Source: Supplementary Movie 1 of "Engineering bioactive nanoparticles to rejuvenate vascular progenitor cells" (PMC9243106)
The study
The authors work with human endothelial colony-forming cells (ECFCs) grown from umbilical cord blood of normal pregnancies or pregnancies with gestational diabetes (GDM). They attach liposomal nanoparticles to the cell surface, carrying either vehicle (Vh-NP) or the TGF-β inhibitor SB-431542 (SB-NP), and test cell behaviour, including migration.

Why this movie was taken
It is one of four wound healing movies (normal or GDM cells, each with Vh-NP or SB-NP). This one shows normal ECFCs with Vh-NP, the drug-free control. It is a single panel of high contrast brightfield time-lapse with a cell-free strip (the wound) between two areas of cells. The paper does not say what the orange-red tints report; the nanoparticle recipe includes the red dye DiI, but a link is unconfirmed. The printed clock runs from 0:00 to 14:00, taken as hours after wounding. The scale bar label is not legible; the matching figure gives 1 mm.

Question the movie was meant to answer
How do normal ECFCs carrying drug-free nanoparticles behave around a wound over 14 h, as a baseline for the other conditions?

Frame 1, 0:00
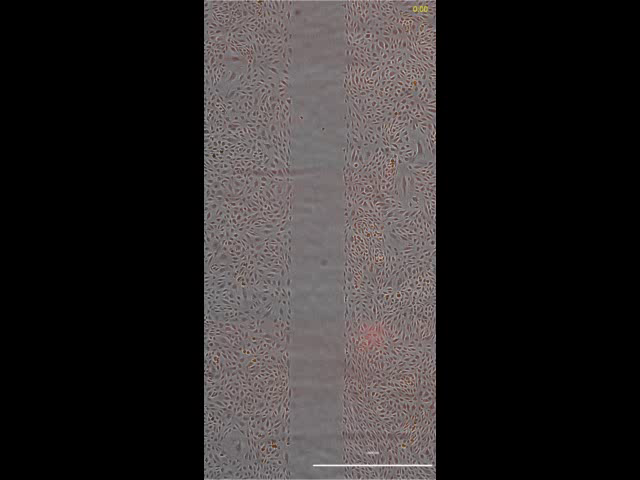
Endothelial colony-forming cells are circulating vascular progenitors that multiply readily and can line or repair vessels. In culture they form a flat monolayer, joined by VE-cadherin junctions and anchored to the substrate by integrins. Contact with neighbours on all sides normally restrains migration. When a cell gains a free edge, that restraint is lost on one side: Rac-driven actin polymerisation can push a lamellipodium into the open space, while junctions pull follower cells along, and growth factors such as VEGF and FGF support the movement. TGF-β signalling can modulate this response, but these cells carry nanoparticles without the TGF-β inhibitor, so the movie tests how normal cells bearing only the carrier behave at a wound.

At time zero the response has not visibly begun. Two dense sheets of spindle-shaped to polygonal cells, locally aligned in swirls, face each other across an almost empty strip, roughly 0.4–0.5 mm wide if the bar is 1 mm. Both margins are nearly straight, with no leader cells projecting. The sheets are not uniform: deeper inside the right-hand one, larger, spread cells lie in sparser patches. Scattered tinted clusters may be nanoparticle-rich cells or rounded, dying ones; the image cannot decide.

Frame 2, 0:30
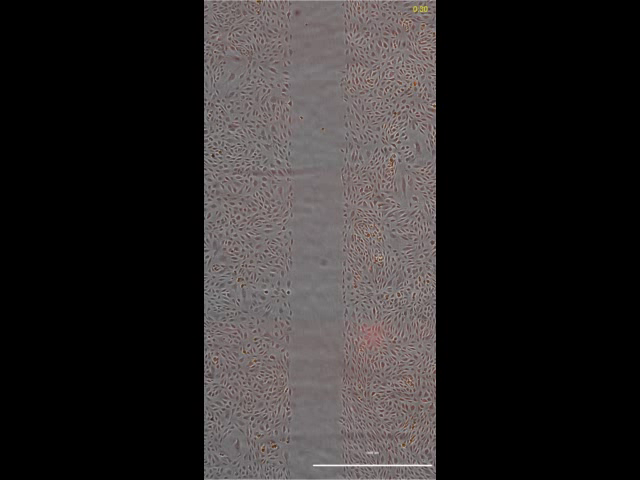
The edge cells on both sides are probably making the first adjustments to their free side, but coordinated closure has not begun. The right-hand margin, nearly straight at time zero, is slightly uneven: a few cells bulge into the gap by roughly a cell width or less. The left margin creeps out too. Once a small sideways shift of the whole field is discounted, each margin has gained no more than about 10 µm, and no clear leader cells have emerged.

After a scratch in human umbilical vein endothelial sheets, front cells form lamellipodia before followers elongate and migrate (PMC5738342). That probably applies here, but lamellipodia are too thin to see at this magnification. Inside the sheets, small shifts in cell position and shape show that confluent cells still jostle. One rounded, bright-rimmed cell near the right margin is no longer recognisable, while two dark, round cells appear at and just behind the left margin. Division, respreading or detachment could explain such changes.

Two specks in the gap stay attached while the margins move, so they are probably stuck debris or inactive cells rather than migrating ECFCs.

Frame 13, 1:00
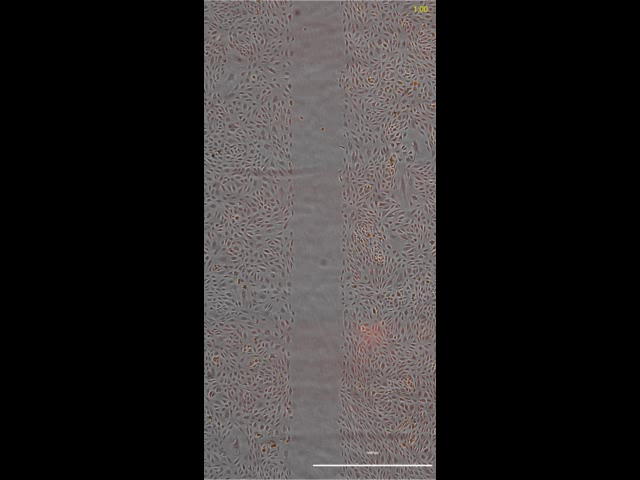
Edge cells on both sides have begun to move into the gap, but still as rows rather than behind distinct leaders. Since time zero each margin has gained roughly 15 µm, about a cell width at most, and the gap has narrowed to about 370 µm. One slender, bright-edged cell near mid-height on the right projects slightly beyond its neighbours. The right side seems to lead only because the whole field shifts slightly sideways during the first hour; allowing for that, the two fronts start together. This pattern fits spreading and early crawling: Rac-driven protrusion and new integrin adhesions would pull the front rows outward, with junctions probably keeping them continuous. Neither process is directly visible here.

Behind the fronts, cells have changed position and orientation, yet no directed stream toward the wound is apparent. A few have newly rounded up with bright rims, one in the left sheet and one deep in the right, while two dark, round cells near the left margin are no longer distinct. Such turnover could reflect mitosis, respreading or detachment. The broad tinted patch stays put while cells beneath it rearrange, so it probably does not mark a moving group of cells.

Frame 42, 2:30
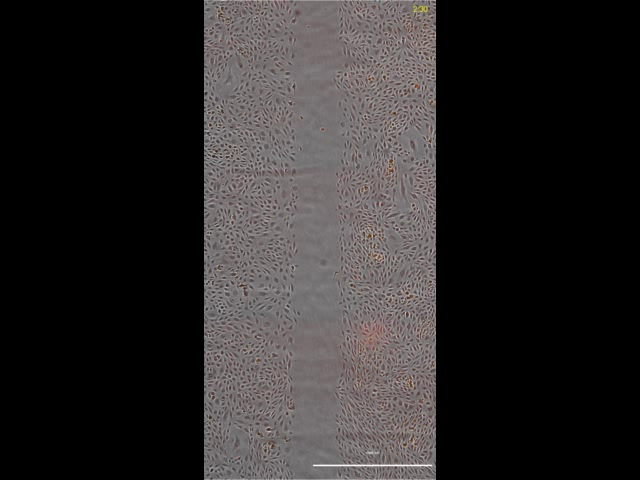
Both sheets keep advancing at matching speeds, so closure is two-sided. Since 1:00 each margin has moved outward by a little under 20 µm, narrowing the gap from about 370 to 340 µm. That averages 11-12 µm per hour per side, a slow pace compatible with crawling. The front rows remain mostly continuous, with shallow bulges and a few cells projecting from either margin, but no long leader-led fingers.

Movement is still confined to the rows near the wound. Cells within roughly 250 µm of either edge drift inward at a few µm per hour, while those 500 µm back hardly move. The edge therefore pulls away from a nearly static interior without opening a cell-free split, so the near followers are probably coupled through VE-cadherin junctions and stretch to fill in. Many edge cells still lie along the margin, suggesting that polarisation toward the wound is incomplete.

Just behind the left edge, a cell rounded up by 2:00 and lost that shape by 2:30. This could be mitosis, but distinct daughters are not resolved. The advance is too uniform to come from scattered divisions; migration and spreading explain it better.

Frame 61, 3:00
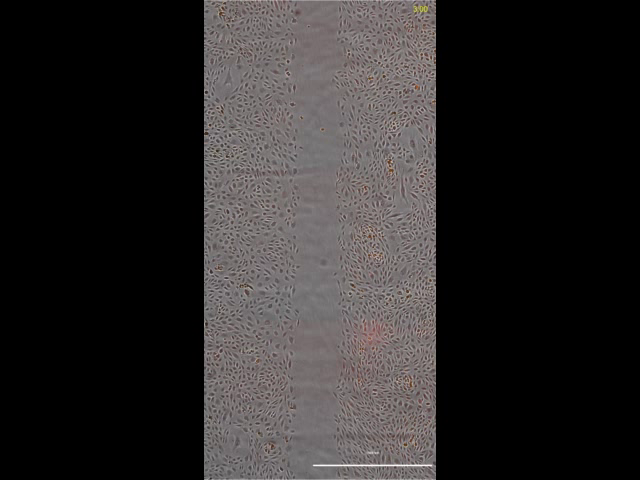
Collective closure continues, but only as a small step: each margin gains roughly 5 µm, near the measurement limit, leaving a gap of about 325 µm. The front cells still form nearly straight rows without leader-led fingers, so adhesion and junctional coupling probably keep them crawling together. Half an hour is too short to tell whether they have slowed.

Cell turnover is clearer than the advance. A few rows behind the right edge, a tight pair of bright-rimmed cells loses its rounded form and blends into the sheet. This fits daughters respreading after division, although two dying cells detaching would look similar. On the upper left margin, two edge cells round up, one looking almost double, which suggests mitosis or reduced adhesion.

Deeper in the right sheet, cells arranged radially around a small star-shaped clearing draw in and make it less distinct. Neighbours are probably spreading to preserve the monolayer while its edge moves.

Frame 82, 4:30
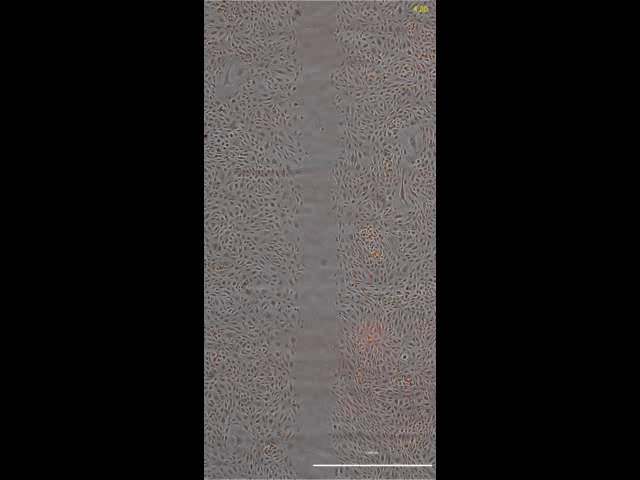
Collective closure continues and has quickened slightly, so the small step at 3:00 did not mark a slowdown. Over 1.5 hours the gap narrows from roughly 325 to 280 µm, about 15 µm per hour per side against 11-12 earlier. The advance is uneven, though: around mid-height the left sheet gains more than the right, while the upper right margin also moves out. A slender cell slightly ahead on the left stays close to its neighbours, so no leader-led finger forms.

More of the left sheet is being recruited. Rows roughly 450-600 µm behind its margin, nearly still before 3:00, now drift toward the wound at about 3 µm per hour, and some cells several rows back lie with their long axes across it. In epithelial sheets, advancing cells pull on their followers, which then become polarised (PMC5990758). A similar pull through junctions could act here, although local swirls could also align the cells. The sheet stays continuous as it extends, which fits coupled crawling and spreading.

One cell in the right sheet has rounded up, and a small dark pair appears at the left edge; division or death could explain either. Several clusters and a stationary gap speck lose tint together, so this fading probably reflects imaging rather than nanoparticle loss.

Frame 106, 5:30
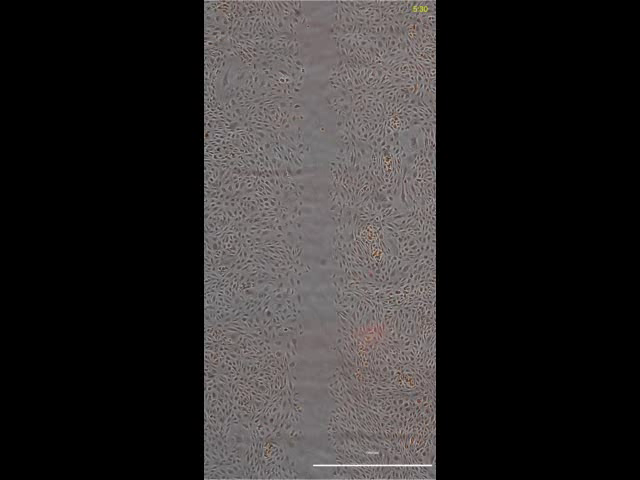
The two sheets keep crawling toward each other without losing pace. The gap narrows from roughly 280 to about 250 µm, still about 16 µm per hour per side on average. Advance remains patchy: around and below mid-height a few left-edge cells sit slightly ahead of their row, while the lowest stretch of the left margin barely moves. Such differences could reflect local variation in protrusion, adhesion or cell packing. Neighbours keep close to the forward cells, so junctional coupling probably still limits them to shallow bulges.

The rounded cell deep in the right sheet disappears by 5:00 without leaving a hole, compatible with division and respreading, although daughters cannot be traced. A dark, round cell stands out on the lower left margin at 5:00 and is gone by 5:30, and new bright-rimmed cells appear at and behind the upper left margin. Rounding therefore continues on both sides; death remains possible. The right sheet's sparse patch persists, so advance does not require uniformly dense cells behind the edge.

The fixed gap speck and several clusters regain tint together, supporting an imaging cause for the earlier fading.

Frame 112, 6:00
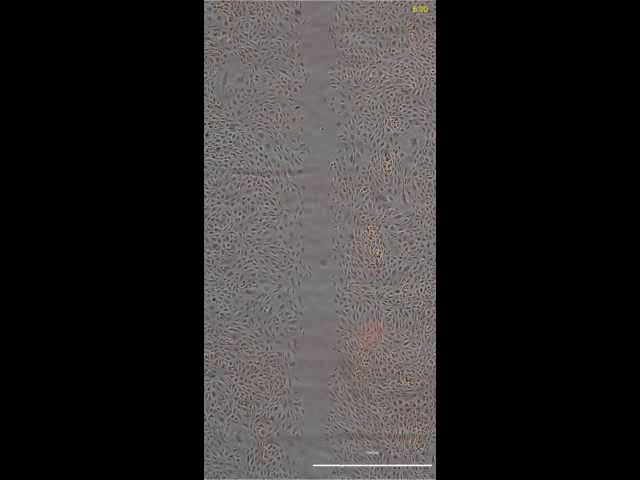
The two sheets continue closing the wound by coupled crawling, but half an hour adds only about 5–10 µm per margin on average. The gap is now roughly 230–240 µm, consistent with the established pace within measurement error. Both front rows stay broadly continuous, with shallow bulges and no leader-led fingers, so junctional coupling and traction from edge cells probably still work together.

Cells at the margins also keep changing shape. The bright-rimmed cells at and behind the upper left edge persist through most of the interval, then lose that form without leaving an obvious hole. On the right edge, a compact, dark pair with bright rims becomes distinct by 6:00. Mitotic rounding and respreading would fit both changes, letting cells divide while the sheet advances, but without traceable daughters, death or detachment remains possible.

The right sheet's sparse patch persists, so followers have not filled it.

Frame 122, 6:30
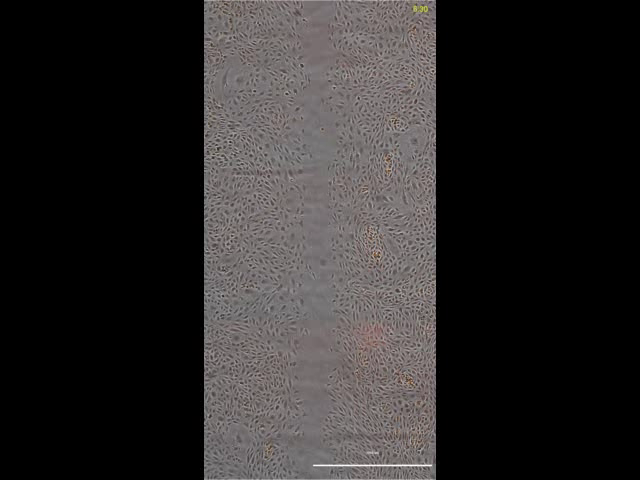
The sheets keep crawling inward, again by a small step: each margin gains roughly 5–10 µm on average, near the measurement limit, leaving a gap of about 220 µm. The clearest movement is just below mid-height on the left margin, where a few slender cells lengthen and reach obliquely into the gap, slightly ahead of their row. Rac-driven protrusion at their free ends, with rear adhesions still holding, could stretch them this way. They could be emerging leaders, but no column of followers trails them yet.

The compact dark pair on the right edge is no longer distinct and leaves no obvious hole, which favours division and respreading over death without proving it. A bright-rimmed group several rows behind that edge also flattens into elongated cells, while new dark, compact cells appear near the upper margins on both sides. Rounding and respreading therefore continue alongside migration. Many separate clusters gain tint together, so imaging is a likelier cause than nanoparticle redistribution.

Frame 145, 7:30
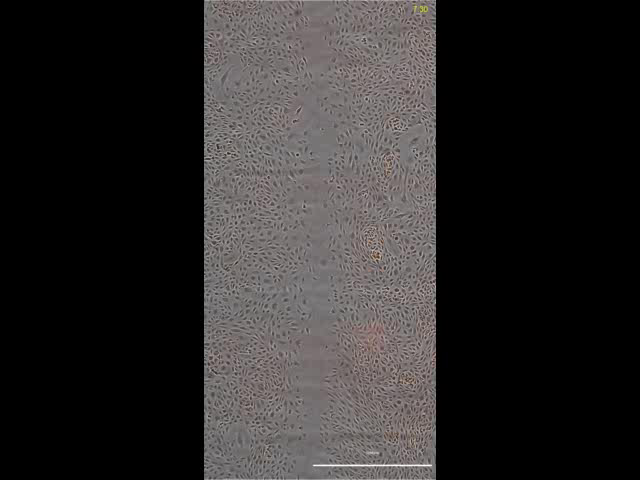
The two sheets keep closing the wound by coupled crawling. Over this hour the gap narrows from about 215 to roughly 180 µm, about 16 µm per hour per side on average. It is narrowest toward the top, where left-edge cells have moved furthest in, and wider lower down.

The upper fronts give good evidence of division during migration. The dark, compact cell on the upper left edge at 6:30 becomes two stacked profiles by 7:00 and two slender, splayed cells by 7:30. Opposite it, the compact cell on the right edge is replaced by two small profiles by 7:00. Mitotic rounding, separation and respreading explain both sequences better than death, and the rows stay continuous while it happens.

The slender left-edge cells that seemed possible leaders at 6:30 shorten over the hour while remaining slightly ahead of their row, and no finger forms behind them. Their reach now looks like a temporary bout of protrusion within a cohesive front.

Other cells round up too: one at mid-height on the left margin and a compact group in the upper right sheet by 7:30. A pair of elongated, dark, bright-rimmed cells stands out on the upper left margin. The right sheet's sparse patch remains open.

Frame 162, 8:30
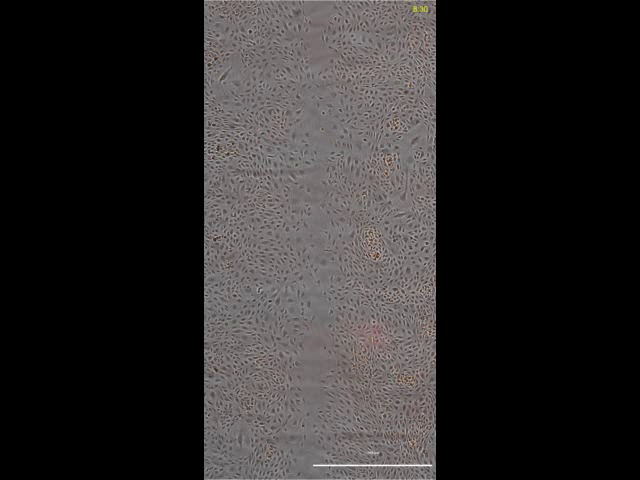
The two sheets make their first crossing of the wound. In the upper third, spread cells lie in a loose chain from one side to the other by 8:00, and more fill in by 8:30, so the cell-free strip no longer runs the full length of the field. Neighbours in this chain are near enough to touch, so new VE-cadherin contacts could be starting, but cell borders are not resolved. Lower down the strip stays open, and averaged over the field the gap narrows from about 180 to 140 µm, near 20 µm per hour per side. Sustained traction by edge cells, with followers coupled through junctions, still explains this best.

Rounding continues at the fronts. A new dark pair appears on the upper left edge by 8:00, another tight pair stands on the lower left edge at 8:00 and is gone by 8:30, and a dark, round cell sits within the upper gap itself at 8:30. Two adjacent dark, round cells near the right edge appear by 8:00 and lose that form by 8:30 without leaving a hole. Mitosis and respreading would fit, though detachment remains possible. By contrast, an elongated dark cell on the upper left margin keeps its shape throughout, so it is not simply a cell in mitosis.

Deeper in the right sheet, a compact oval nest ringed by curved cells stays put, so local packing does not dissolve as the margin advances.

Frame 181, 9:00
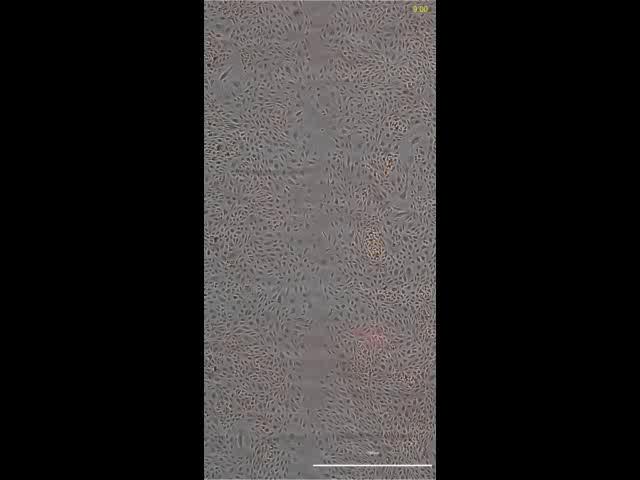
The wound is breaking up from a strip into separate cell-free pockets. The loose chain across the upper gap persists, cells from both sides nearly meet just below mid-height, and near the bottom a few cells now lie across the gap. The largest open stretch is confined to the lower half. Averaged over the field, each margin gains only about 5-10 µm, near the measurement limit, leaving roughly 120-130 µm. Where cells lie across the gap, new VE-cadherin contacts and contact inhibition could be starting; around the pockets, edge cells still have free space to enter. Neither junctions nor a local halt can be seen.

The dark, round cell in the upper gap at 8:30 is replaced by two small profiles at 9:00, as expected if it has divided inside the sparse bridge. Division there would add cells where packing is lowest.

Edge cells still change shape as they advance. A slender cell lying across the right margin at mid-height becomes less distinct, and thin, oblique, bright-edged profiles appear nearby, so protrusion probably comes in brief bouts.

A bright-rimmed cell or pair in the left sheet loses that form without leaving a hole, while a new dark, round cell appears beside the oval nest on the right. The nest itself holds its place, so its local cohesion persists.

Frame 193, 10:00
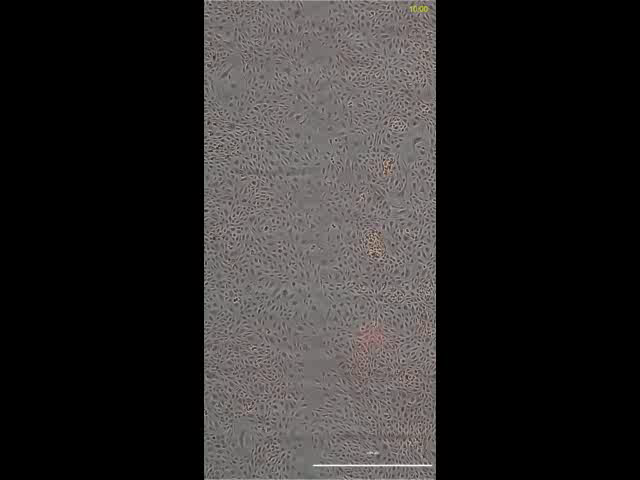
The two sheets keep joining piecemeal while their remaining open fronts advance, and the cell-poor width falls from about 120-130 to around 90-100 µm on average. Cells now lie across the gap in the upper stretch, just below mid-height and near the bottom. Open pockets persist near mid-height and in the lower half. New VE-cadherin junctions could begin replacing Rac-driven protrusion with contact inhibition at the crossings, but no junction is resolved.

Movement now reaches far behind the fronts. In the right sheet, rows roughly 400-600 µm from the wound drift inward at a few µm per hour, having been nearly still until about 7:00. The left sheet's deep rows, already recruited, move somewhat faster. Followers are probably pulled through their junctions or freed to move as the rows ahead spread and thin.

The left front shows another likely division. Near mid-height, a front cell becomes dark, compact and bright-rimmed by 9:30, and by 10:00 two small bright-rimmed profiles lie in its place. This fits mitotic rounding followed by daughters separating, although fragmentation of a dying cell is not excluded. New compact, dark cells or pairs also appear near the right edge and deeper in the left sheet. The oval nest stays compact, so its cells do not disperse into the advance.

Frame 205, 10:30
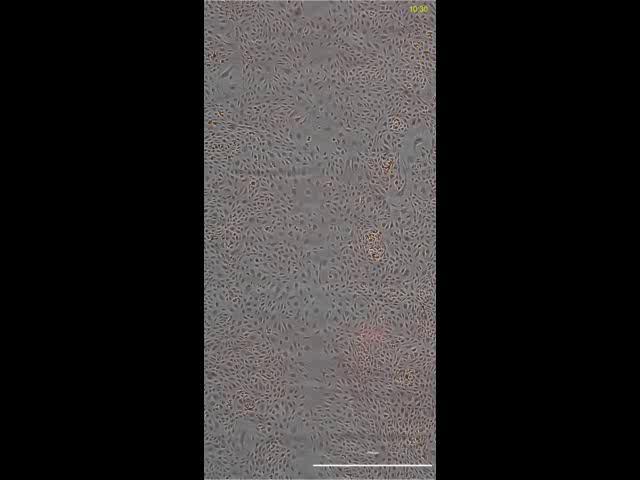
The two sheets are now joined along most of the wound, and what remains open is a set of short pockets, the longest about 0.4 mm, in the lower half. The cell-poor width falls by only a small step, near the measurement limit, to roughly 80-90 µm on average. In the upper and middle stretches, sparse, spread cells make the two margins hard to tell apart. Contacts between the sheets are therefore likely there, but new junctions are not resolved. Cells around the lower pockets keep free space to move into.

The two small profiles at the left front near mid-height flatten into faint, elongated shapes. This strengthens division and daughter respreading over fragmentation. The dark pair near the right edge and the one deeper in the left sheet also lose their compact form without leaving holes, as expected if they have respread.

New dark, round cells appear on both sides of the upper gap, the left one already looking double. Another lies just behind the right margin, ringed by curved neighbours, and a larger one lies deep in the right sheet beside a tinted cluster. Mitotic rounding is likely, but death is not excluded. The oval nest stays in place.

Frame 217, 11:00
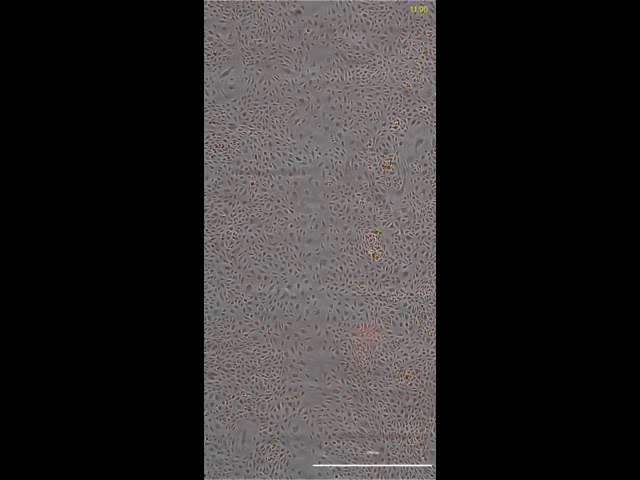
The sheets keep filling the wound by another small step, leaving a cell-poor width of roughly 70 µm on average. In the upper and middle stretches, spread cells from both sides are scattered across the former strip. Along its centre, cells are now about half as densely packed as in the flanking sheets. Edge cells are probably making VE-cadherin contacts there, but no junction can be resolved. Lower down, a clear pocket persists, so its cells still have a free edge to respond to.

The two dark, round cells flanking the upper gap lose that form, and small, flatter cells occupy the area. This favours mitosis and respreading, and such divisions could add cells to the sparse fronts, though daughters cannot be traced. In the right sheet, a large dark, round cell beside the tinted cluster also disappears without leaving a hole. New compact, dark cells appear near the top and bottom of the wound.

The oval nest stays put but now looks like two tight lobes, perhaps because its cells are contracting or rearranging. A change in focus could exaggerate this.

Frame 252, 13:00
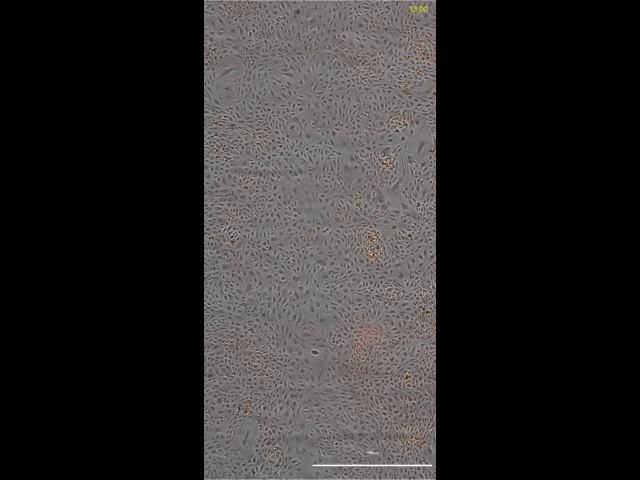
The joined sheets fill the last pockets: by 13:00 only a small cell-poor area remains low in the former wound. Packing along the centre of the former gap rises from about half to about two-thirds of that in the flanking sheets. Rows on both sides still flow inward at roughly 8-12 µm per hour, and the sheet's deeper rows follow more slowly. Cells probably make new VE-cadherin contacts where they meet, but contact inhibition has not stopped the sheets: they continue to feed cells into the thin zone. The merged zone remains sparse, so spreading and migration covered the wound before crowding could equalise.

In the middle of the former gap, a cell is dark and round by 12:00, two small profiles lie there by 12:30, and both are flatter by 13:00. Division and daughter respreading fit, although it is unproven. In the lower pocket, a large spread cell at 12:30 has contracted by 13:00 into a dark, bright-rimmed cell, probably by mitotic rounding or loss of adhesion. The oval nest and the sparse patch in the right sheet persist, so closure does not even out the sheet behind it.

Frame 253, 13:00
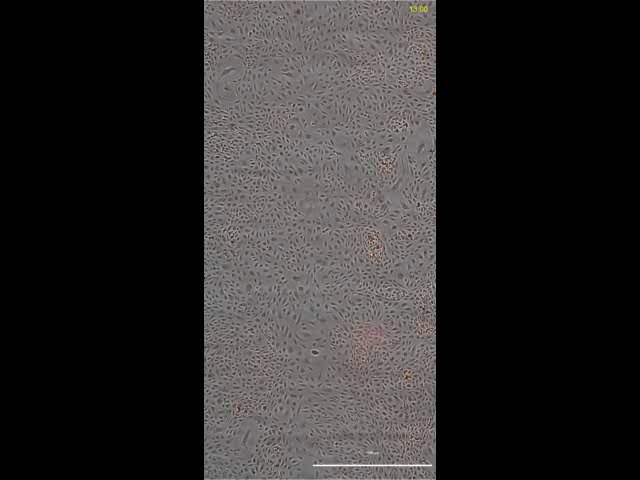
The system shows no resolvable biological change: the clock still reads 13:00, and the cells keep the same positions and shapes. The sparse, merged layer therefore stays as described, with the small cell-poor pocket still open low in the former wound. This is the same time point shown again, so the stillness is not evidence that contact inhibition has stopped the cells. Likewise, the dark, bright-rimmed cell in the pocket is unchanged, which says nothing about how long it stays rounded or whether it is dividing or dying.

Tint weakens in several clusters and at a small profile in the middle of the former gap while the cells beneath hold their arrangement. This variation comes from imaging or video compression, so it reports neither nanoparticle loss nor the health of those cells.

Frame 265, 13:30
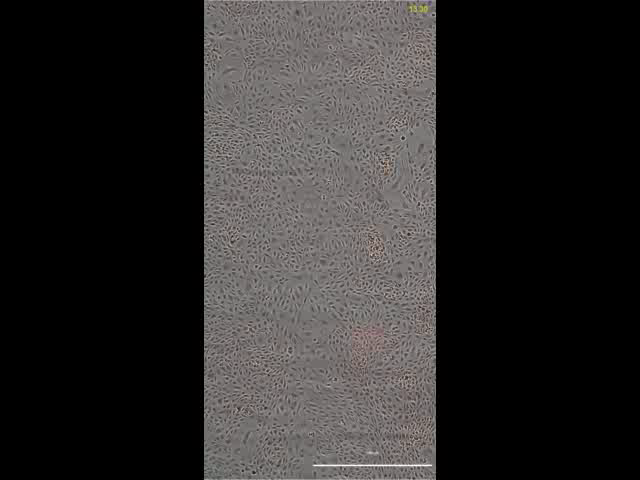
The joined sheets keep feeding cells into the former wound: no cell-free strip reappears, and rows on both sides still flow inward at roughly 7-16 µm per hour, as before. Contact between the sheets has therefore not halted crawling, which is plausible while the merged zone stays thinner than its flanks and cells there still have room. Its packing rises only slightly in this half hour.

Cell shape changes continue after the sheets meet. In the upper right sheet, a spread cell in a sparse area contracts in place into a dark, round, bright-rimmed cell, probably by mitotic rounding as it loosens its adhesions. In the former gap near mid-height, a tight pair of small dark profiles appears, compatible with separating daughters. A similar pair in the right sheet flattens, as respreading daughters would. The dark cell in the low pocket is gone; small bright-rimmed profiles lie close by and could be its daughters, but respreading and detachment remain possible. Another large rounded cell stands to the left of the pocket. Division and inward flow could together fill the thin merged zone.

